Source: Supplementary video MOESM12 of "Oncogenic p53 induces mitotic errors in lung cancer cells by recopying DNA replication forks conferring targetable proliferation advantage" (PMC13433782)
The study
The authors work with human lung cancer cells carrying a mutant p53, compare them with matched cells in which p53 is depleted by shRNA, and test how mutant p53 affects DNA replication, cell division and the response to checkpoint kinase inhibitors.

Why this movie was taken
It belongs to a set of live recordings of H1975 cells (p53-R273H) given vehicle, an ATM inhibitor, a Chk1 inhibitor or both. Here the cells are mock-depleted (shCT), so they keep their mutant p53, and are treated with the Chk1 inhibitor MK8776 (10 µM; the legend says treatment for 24 h, then filming). Cells stably express GFP-tagged histone H2B (green), which marks chromatin. Left panel: green channel alone; right panel: green over what appears to be a transmitted-light image. Green arrows were added by the authors; their meaning is not stated. Spinning-disc confocal; the legend gives 5 min per image, the methods 3 or 5 min depending on the assay. No clock or scale bar is seen in the frames supplied.

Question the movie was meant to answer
How do individual cells that keep mutant p53 behave over time, including progress through interphase and mitosis, under Chk1 inhibition?

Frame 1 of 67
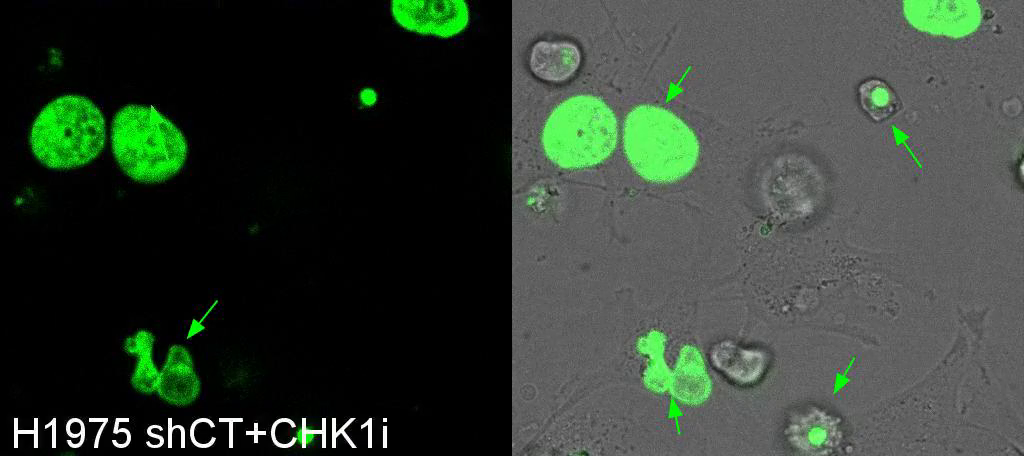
These H1975 lung cancer cells carry p53-R273H, a DNA-contact mutant that binds normal p53 target genes poorly, so they probably cannot mount a proper p21-dependent G1 arrest and lean on the S and G2 checkpoints. Chk1, activated by ATR at stressed replication forks, normally supports these by restraining CDC25 and CDK activity, which limits origin firing, protects forks and delays mitosis until replication is finished. MK8776 removes that brake, and the movie asks whether individual cells then keep cycling, divide badly or die. H2B-GFP sits in nucleosomes, so it reports chromatin shape and compaction.

After about a day in drug, the population is already mixed. Two neighbouring cells are in interphase, with large, smooth nuclei, decondensed chromatin and dark, H2B-poor holes that are probably nucleoli. A third nucleus, cut off by the field edge, also looks decondensed, with an H2B-rich rim and a dimmer interior. Below the pair, two adjoining nuclei are lobed and constricted, possibly after faulty chromosome segregation, though this frame cannot show their history. Elsewhere, shrunken cells hold their chromatin in a single compact, bright ball, one inside a ruffled, blebbed cell body. That is pyknosis, consistent with apoptosis. The authors' arrows mark one large nucleus, the lobed nuclei and two of these dead cells. No cell shows a clear metaphase plate or separating anaphase chromosomes.

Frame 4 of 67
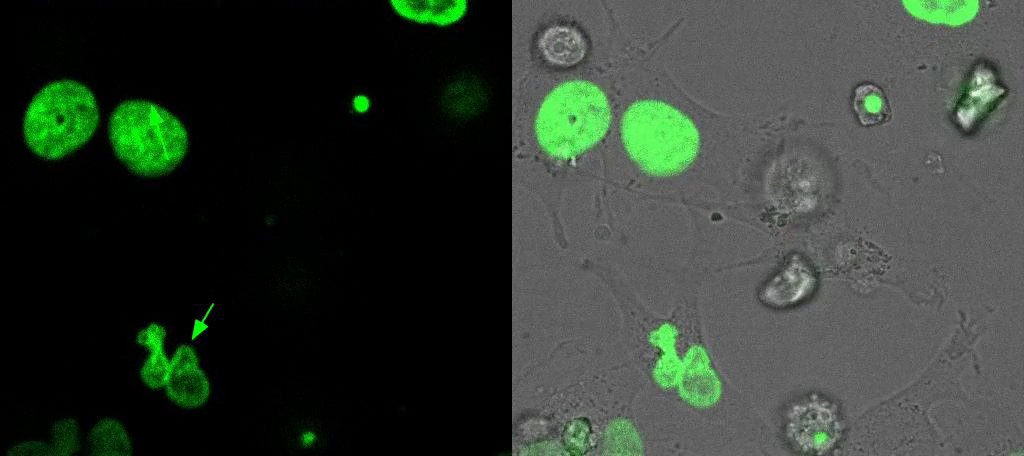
The living cells stay in interphase over these three intervals (about 15 min at the legend's rate), so Chk1 inhibition is not visibly driving anyone into mitosis. The two large neighbouring nuclei keep smooth borders and decondensed chromatin, without the condensation expected in prophase; they shift slightly apart, and the dark holes vary as though the optical plane is moving through them.

The lobed nuclei are more informative because they hold their constrictions while moving together. A segregating chromosome mass would normally change shape on this timescale, so these are probably stable, misshapen interphase nuclei. The surrounding cell looks spread and attached, and the pair may share one cytoplasm, which would fit an earlier failed division, though no boundary is clear enough to settle this.

The shrunken cells keep their single compact chromatin balls, supporting established death rather than mitotic rounding. The lower ball looks dimmer, but focus could explain that as readily as chromatin loss.

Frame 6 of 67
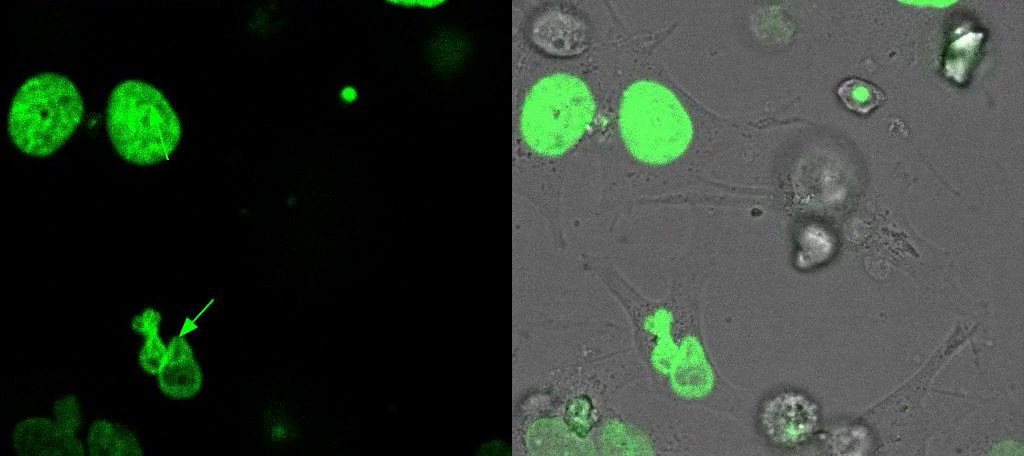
The cells do not advance through the cycle over these two intervals: the two large nuclei stay smooth and decondensed, with nucleolus-like holes still visible, so Chk1 inhibition is not visibly pushing either into mitosis. An author arrow stays on one of them, so that cell is being followed. The weakly fluorescent speck now between them tracks with granular debris sliding past their edges, so it is probably a dead-cell fragment rather than a micronucleus newly shed from either nucleus.

The lobed nuclei keep their necks and an H2B-rich rim around a dimmer interior, supporting stable interphase malformation. As the field drifts, more of two dimmer, smooth interphase nuclei enters view below them. The blunt lobe that seems to bud from one of these coincides with a refractile, granular body, so it is probably a dead-cell remnant lying against, or engulfed by, their cell, and not a misshapen part of the nucleus.

The lower blebbed cell's compact chromatin spot has become faint and scattered while the other pyknotic ball stays bright. Chromatin breakup is possible, but a loosely attached dead cell could also have rolled out of the focal plane.

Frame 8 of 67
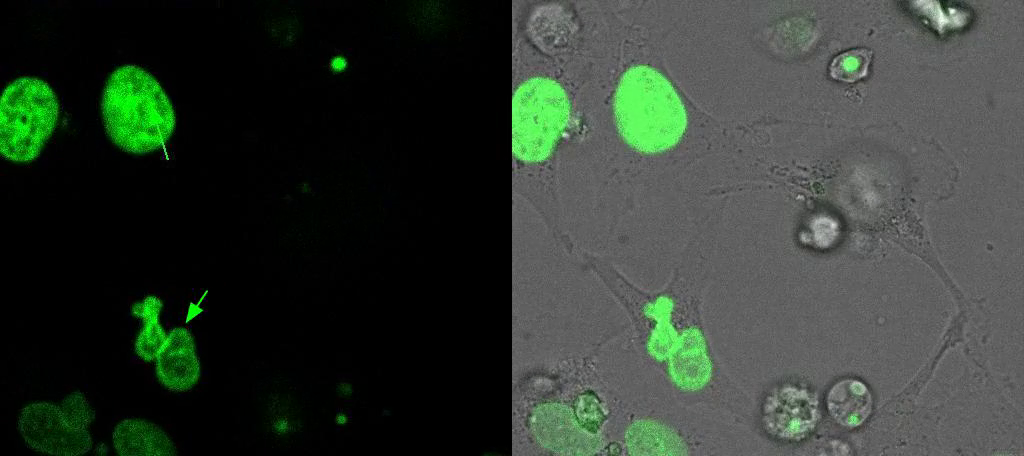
The living cells remain in interphase and keep moving. The two large nuclei separate further, and one gains a shallow dent beside the granular dead-cell debris, so pressure from the debris or cytoskeletal force could cause it. Their chromatin looks patchier, but nucleolus-like holes persist and no threads or rounding appear, so a change of optical plane explains this better than prophase. Beside the dead cells, a spread cell with no clear H2B-GFP signal shows a thin ruffled edge and a long process, suggesting active protrusion despite Chk1 inhibition.

The arrowed lobed nucleus keeps its waist while its tip rounds from a point into a bulb, so it is deformable but not dividing.

The blebbed dead cell's chromatin spot brightened, then dimmed again, favouring rolling through focus over the breakup I raised earlier. Its round neighbour now reveals two small, unequal compact chromatin bodies in a vacuolated cell. Those resemble apoptotic fragments more than daughter chromosome sets, and probably came into focus rather than forming just now.

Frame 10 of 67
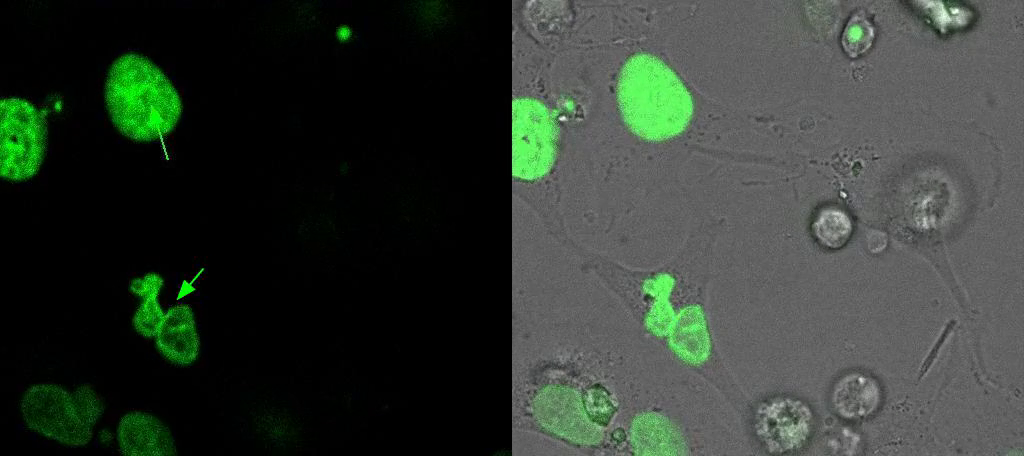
The arrowed lobed nucleus remodels its envelope without dividing: its waist opens out, and by now it is an almost smooth oval crossed by an H2B-rich line. The outer constriction has probably become a fold, or the nucleus has turned so that the fold is seen differently. Its partner keeps its neck and terminal lobes, so this corrects my view of both as fixed malformations. The two large nuclei remain in interphase.

One of them now seems to carry a faint spur pointing to a compact H2B-positive speck. Spur and speck both lie at a small granular, refractile dead-cell body that stays against the nucleus as it moves, so they are more likely two corpse fragments touching its edge than a nuclear bud or a tethered micronucleus.

The spread cell without clear H2B-GFP is migrating: its thin edge and granular cytoplasm advance relative to neighbouring cells, while its long process thins behind it. A rounded body, blurred because it sits above the focal plane, moves with it; this could be the cell's own thick middle or a rounded cell riding on top.

The vacuolated dead cell's two chromatin bodies vanish within one interval, favouring rolling out of focus.

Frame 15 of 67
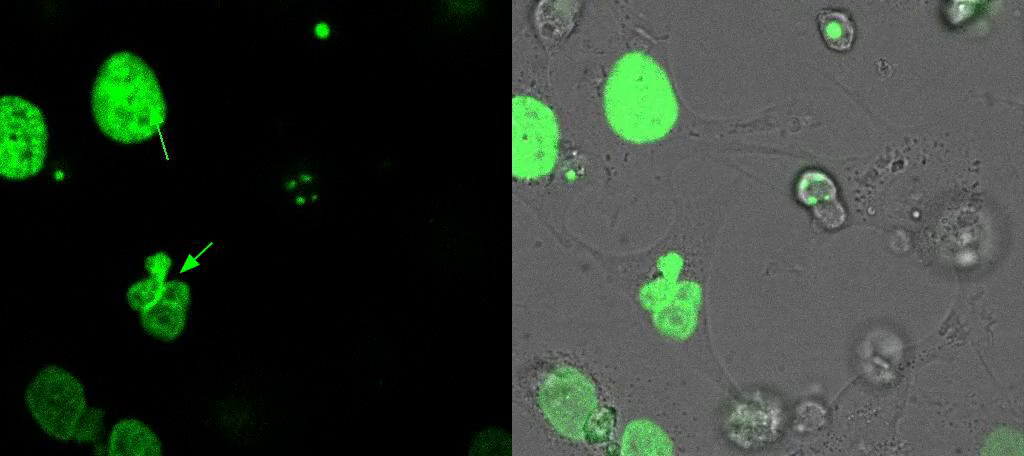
The lobed nuclei draw together into one rosette, still without condensing or segregating chromatin. The smooth oval regains an indentation and reads as two lobes again, so its earlier rounding was reversible reshaping or rotation. Its partner keeps its necked bulb, and a bright H2B-rich seam now runs from that neck between the lobes, probably peripheral chromatin of pressed or overlapping envelopes. Moving as one cluster inside a spread cell makes a shared cytoplasm, or even one multilobed nucleus, more likely, though failed division remains a guess.

The two large nuclei stay in interphase. The small granular corpse beside one of them comes off its edge and slides down it. The corpse's specks separate from the nucleus and fade, then a single round one shows within the same body, as expected of fragments in a body that turns.

A round, refractile cell acquires a side bulge, and four compact chromatin bodies then appear inside it within one interval. Scattered beads like these fit apoptotic karyorrhexis rather than mitosis. The cell already gave a hazy, out-of-focus H2B-GFP signal, so rolling into focus probably explains their sudden appearance.

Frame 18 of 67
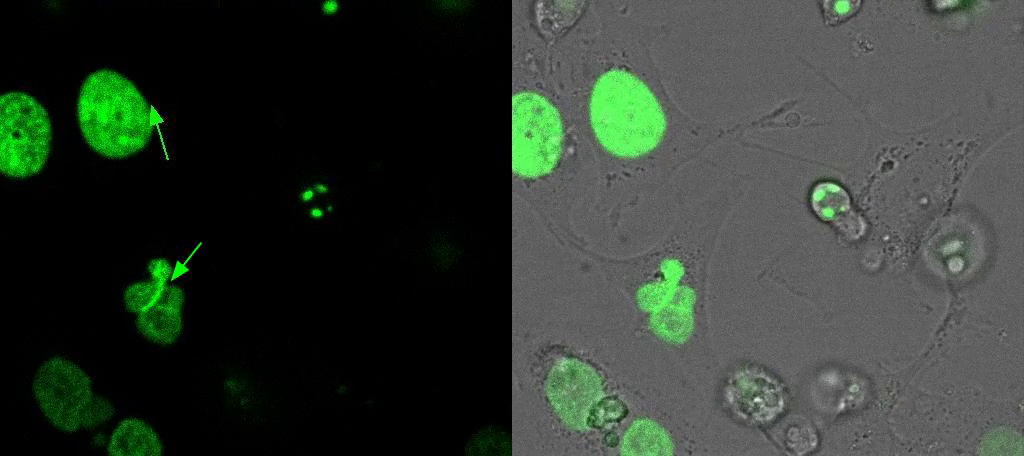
The living cells stay in interphase for another three intervals, with no condensation or mitotic rounding under Chk1 inhibition. Both large nuclei keep decondensed chromatin with dark, nucleolus-like holes, and the gap between them closes by roughly 40%. The speck beside them fades and disappears while neither nucleus changes, which further supports a passing dead-cell fragment.

The rosette changes little: its necked bulb and H2B-rich seam persist in the same arrangement, and the seam stays continuous with the neck. That favours a lasting fold or contact between envelopes over a chance optical section, but it does not show whether the lobes form one nucleus.

The karyorrhectic cell keeps its separate, compact chromatin bodies, now brighter, inside a rounded cell with its bulge. Their failure to align or merge strengthens the apoptotic reading; the brightening could be focus.

The blurred rounded body that travels with the spread cell comes partly into focus. It holds weak, even H2B-GFP beside two refractile inclusions and no condensed chromosomes, so it is not in mitosis. A rounded, perhaps dying cell riding on the spread cell now looks likelier than that cell's own middle.

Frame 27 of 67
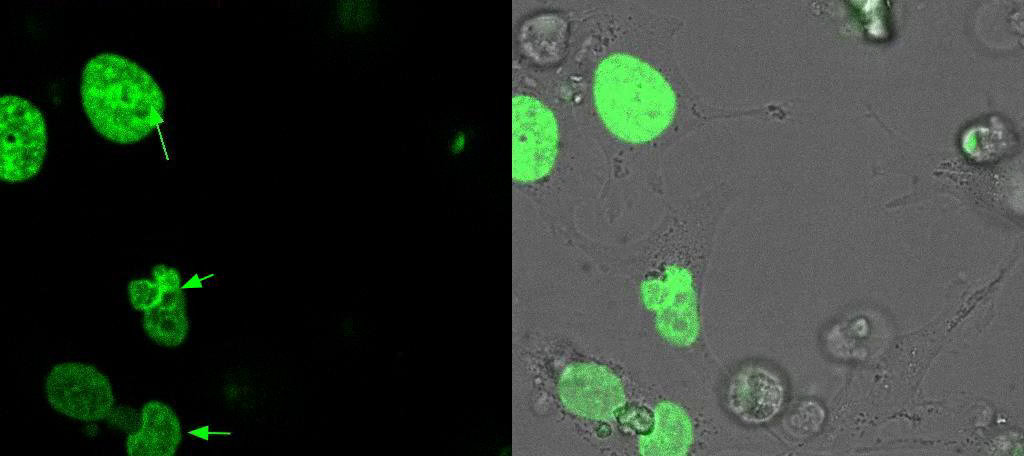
The living cells stay in interphase for nine more intervals (about 45 min at the legend's rate), so Chk1 inhibition still produces no visible mitosis. The arrowed large nucleus turns and its chromatin looks patchier around sharper nucleolus-like holes, but its smooth border and lack of threads favour a change of focal plane over prophase.

The rosette is still reshaping: its bulb settles onto the other lobes, its neck shortens and broadens, and the straight seam becomes a bent border around a separate-looking lobe. This weakens my view of that arrangement as lasting, and fits soft, crowded envelopes.

The newly arrowed nucleus in the lower cluster changes from rounded to kidney-shaped. The dead-cell remnant shifts until it touches this nucleus, and over the next few frames the border caves in at that spot, with the remnant fitting the hollow. Contact before denting makes pressure from an adhering or engulfed corpse probable, though cytoskeletal force could still contribute.

The karyorrhectic cell travels with the withdrawing granular edge of the unlabelled spread cell, probably stuck to it. Its chromatin fades, then returns as one crescent-like patch, probably through rolling rather than fusion.

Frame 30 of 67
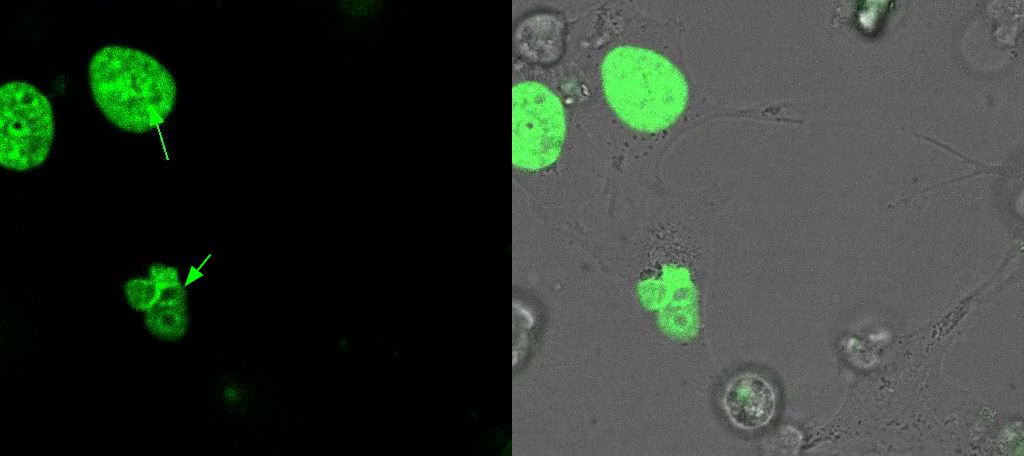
The lower cluster leaves the focal plane all at once: its two smooth nuclei, the dead-cell remnant between them and the granular cytoplasm around them are all present at frame 29 and gone one interval later. Neighbouring cells stay in place and in focus, so a stage or focus jump is unlikely. Sudden detachment of the cells as one sheet is the likeliest reading. The two nuclei kept decondensed chromatin up to their last appearance, with no mitotic rounding or apoptotic condensation, so their loss should not be counted as a seen death or division. A refractile round body now at the edge of the field could be part of the lifted clump, or unrelated debris.

The remaining living cells stay in interphase. The rosette holds its lobes and bent seam, and both large nuclei keep nucleolus-like holes.

The unlabelled cell carries the karyorrhectic cell out of view as its body withdraws, leaving thin branched strands that are probably retraction fibres. The vacuolated corpse's compact chromatin brightens briefly, then disappears, as expected from rolling.

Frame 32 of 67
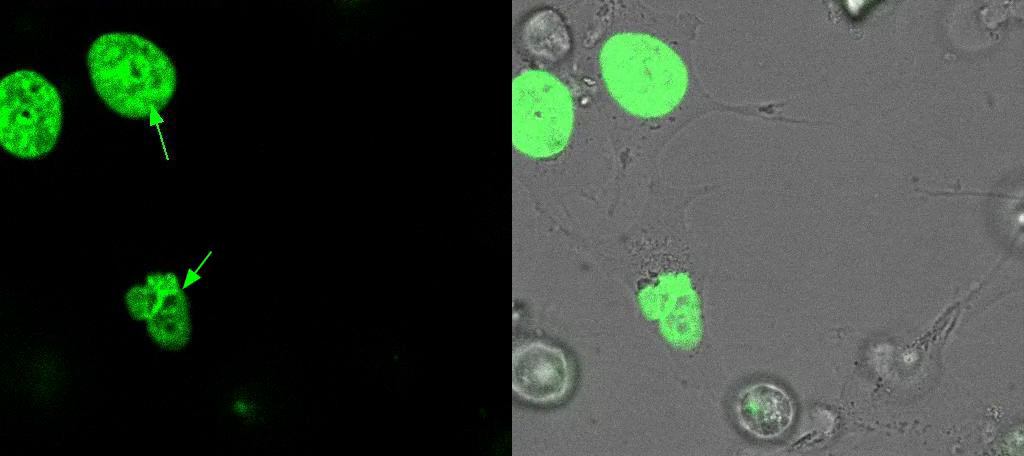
The living cells remain in interphase and keep moving under Chk1 inhibition. The two large nuclei draw closer together while the rosette shifts the opposite way, so these are real cell or nuclear movements and not stage drift. Both large nuclei look brighter, but the rosette and the transmitted-light background brighten by a similar 10-17% in the same frame, so a change of illumination, not chromatin compaction, explains it; borders stay smooth and nucleolus-like holes persist.

The rosette keeps its lobes, while its lower lobe lengthens slightly and its bent seam looks broader. Soft envelopes pressing or sliding over one another would probably do this; no lobes segregate.

The refractile body at the edge is now seen to be a single rounded cell with only a faint, blurred H2B-GFP signal. This makes simple debris less likely and fits a cell lifted above the focal plane, perhaps from the lost cluster. On the opposite side, the branched retraction-fibre strands simplify to one line, probably as attachments release. It leads to a blurred rounded body with a bright inclusion, probably the one the spread cell has carried along, and not a cell newly rounding for mitosis.

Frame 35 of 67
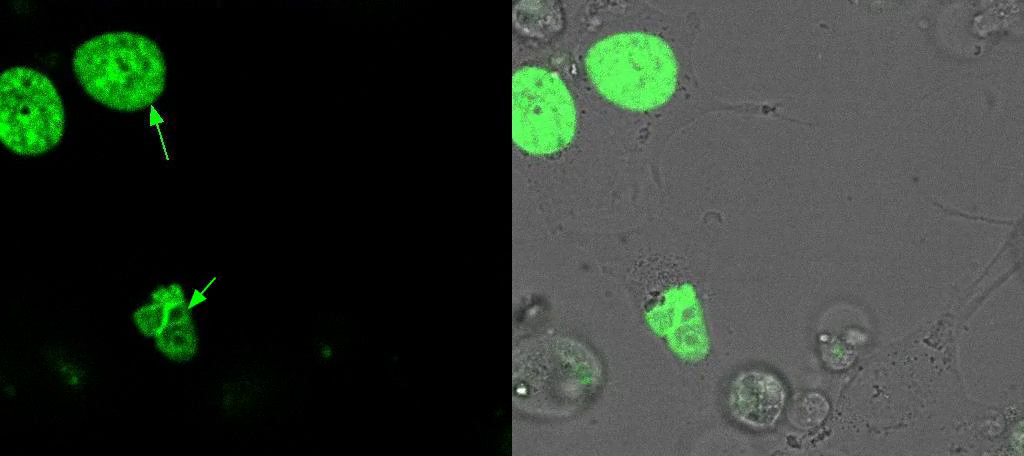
The clearest change is in the rounded cell at the field edge, which balloons. Two small, compact chromatin bodies come into view inside it, then within an interval its outline widens and loses its refractile rim, and by now only faint, scattered H2B-GFP remains. Such small bodies fit apoptotic fragments better than daughter chromosome sets, and swelling as the membrane fails (secondary necrosis) is probable, although rolling or flattening could add to it. This weakens my suggestion that it came from the lost cluster, whose nuclei were last seen intact.

The vacuolated corpse that earlier showed two chromatin bodies is still there beside the granular spread cell, now vesiculated, with a thin bubble and a weak chromatin speck.

The living cells stay in interphase. The arrowed large nucleus turns and moves closer to its neighbour, both large nuclei keep nucleolus-like holes, and the rosette shifts as a unit with its lobes and seam retained.

At the opposite edge, the blurred rounded body slips out of view and leaves a tapering cell margin still joined to its strands, as expected if it was carried along by the spread cell.

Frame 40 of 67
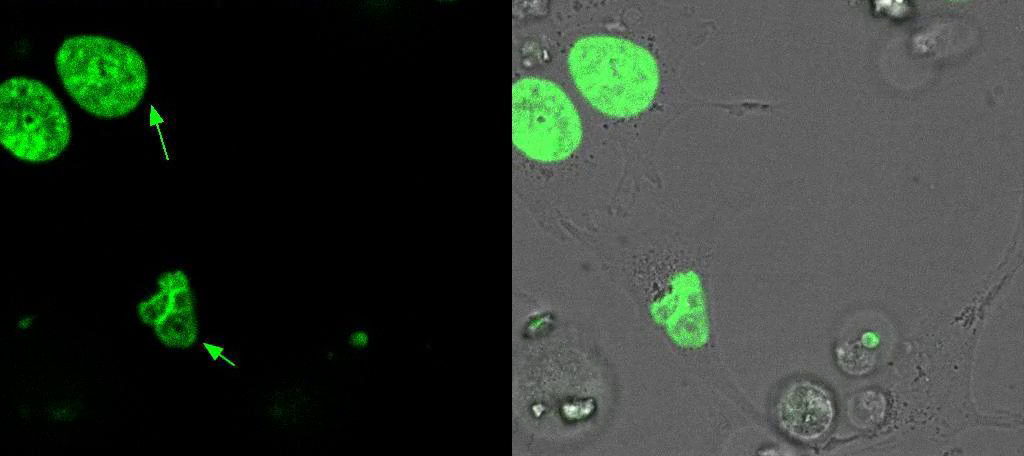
The living cells stay in interphase for five more intervals (about 25 min at the legend's rate), still without visible mitotic entry under Chk1 inhibition. The arrowed large nucleus moves up to its neighbour, halving the gap between them; both keep smooth borders, and the unarrowed one keeps the same small nucleolus-like hole among patchy chromatin. The rosette keeps its lobes and bent seam while H2B-rich rims stand out more around dimmer interiors, as expected from peripheral chromatin along crowded or folded envelopes, though focus may add contrast.

The ballooned dead cell remains swollen and granular as its scattered H2B-GFP fades almost completely, which supports secondary necrosis with chromatin loss, although defocus is not excluded. Refractile lumps now lie in or on it.

The vesiculated corpse loses its chromatin speck, then shows a compact bright ball within one interval, too abrupt for new condensation and probably rolling. It and two neighbouring rounded bodies shift toward the granular spread cell, which probably pulls them along by adhesion. Across the field, the last thin strand fades from view, perhaps as its attachment releases.

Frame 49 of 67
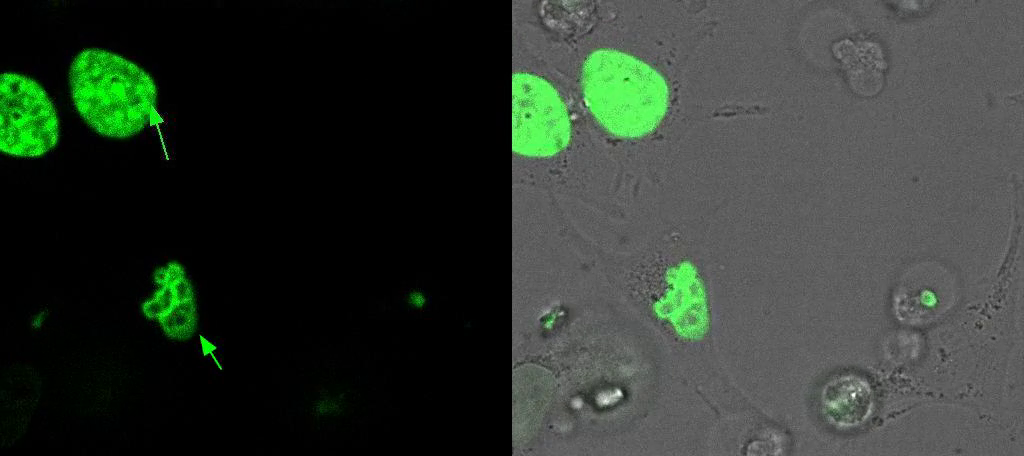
The living cells remain in interphase for nine more intervals (about 45 min at the legend's rate), with no mitotic entry under Chk1 inhibition. The arrowed large nucleus flattens on one side, then tapers as it moves away from its neighbour. From about frame 43 an H2B-rich patch appears at its central nucleolus-like hole and then stays, with narrow dark gaps beside it, probably perinucleolar heterochromatin or a fold in a new optical plane; chromatin elsewhere stays decondensed, arguing against prophase.

The rosette now resolves into several small compartments, each with an H2B-rich rim, which strengthens the multilobed or multinucleate reading without showing how it arose.

A large, smooth, weakly labelled nucleus appears at the field edge, overlapping the ballooned cell. It probably belongs to a neighbour moving in; if it is that cell's own, my secondary-necrosis reading would be wrong.

The granular spread cell withdraws from the once-blebbed corpse, leaving thin strands between them, probably retraction fibres. Only faint, scattered H2B-GFP shows in this corpse. The vesiculated corpse's compact chromatin repeatedly vanishes and returns, supporting rolling.

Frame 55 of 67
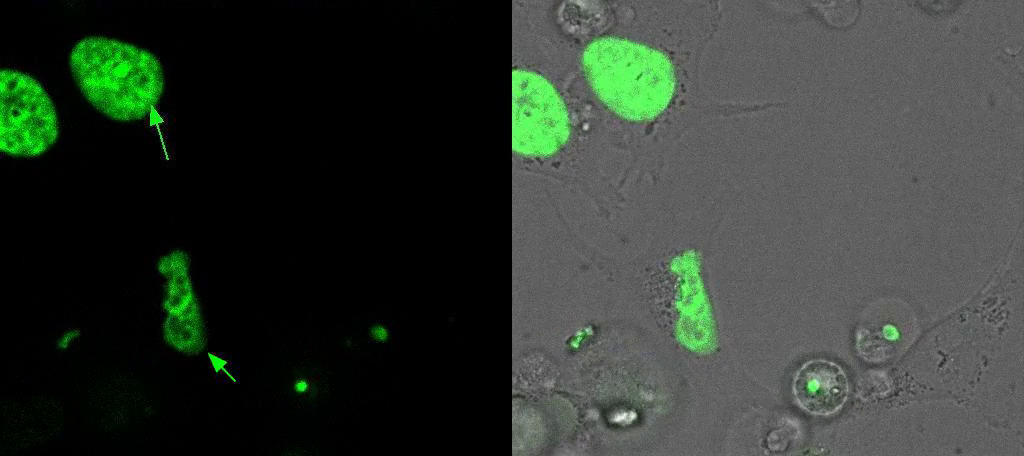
The lobed cell draws its rosette out into a tapering column over six intervals (about 30 min at the legend's rate), and the nucleus becomes about 40% longer. The side lobe folds in, the small lobes stack at one end and the largest lobe settles at the other. The H2B-rich rims persist between them without condensed chromosomes or a separating gap, so this is reshaping, not anaphase. Cytoskeletal pulling or squeezing of a soft, multilobed nucleus is probable; the column also dims, which focus could explain.

Both large nuclei stay in interphase under Chk1 inhibition. The arrowed one keeps its H2B-rich patch, which now looks rounder and is at times ringed by a darker halo. It remains a single focus, so perinucleolar heterochromatin or a fold still fits better than prophase.

The once-blebbed corpse beside the granular spread cell regains a compact chromatin ball within one interval, then keeps it, much as it looked at the start. Its pyknotic chromatin had probably rolled out of the focal plane and had not broken up. A refractile cell with bright chromatin briefly crosses the opposite edge, too incompletely seen to tell death from mitosis.

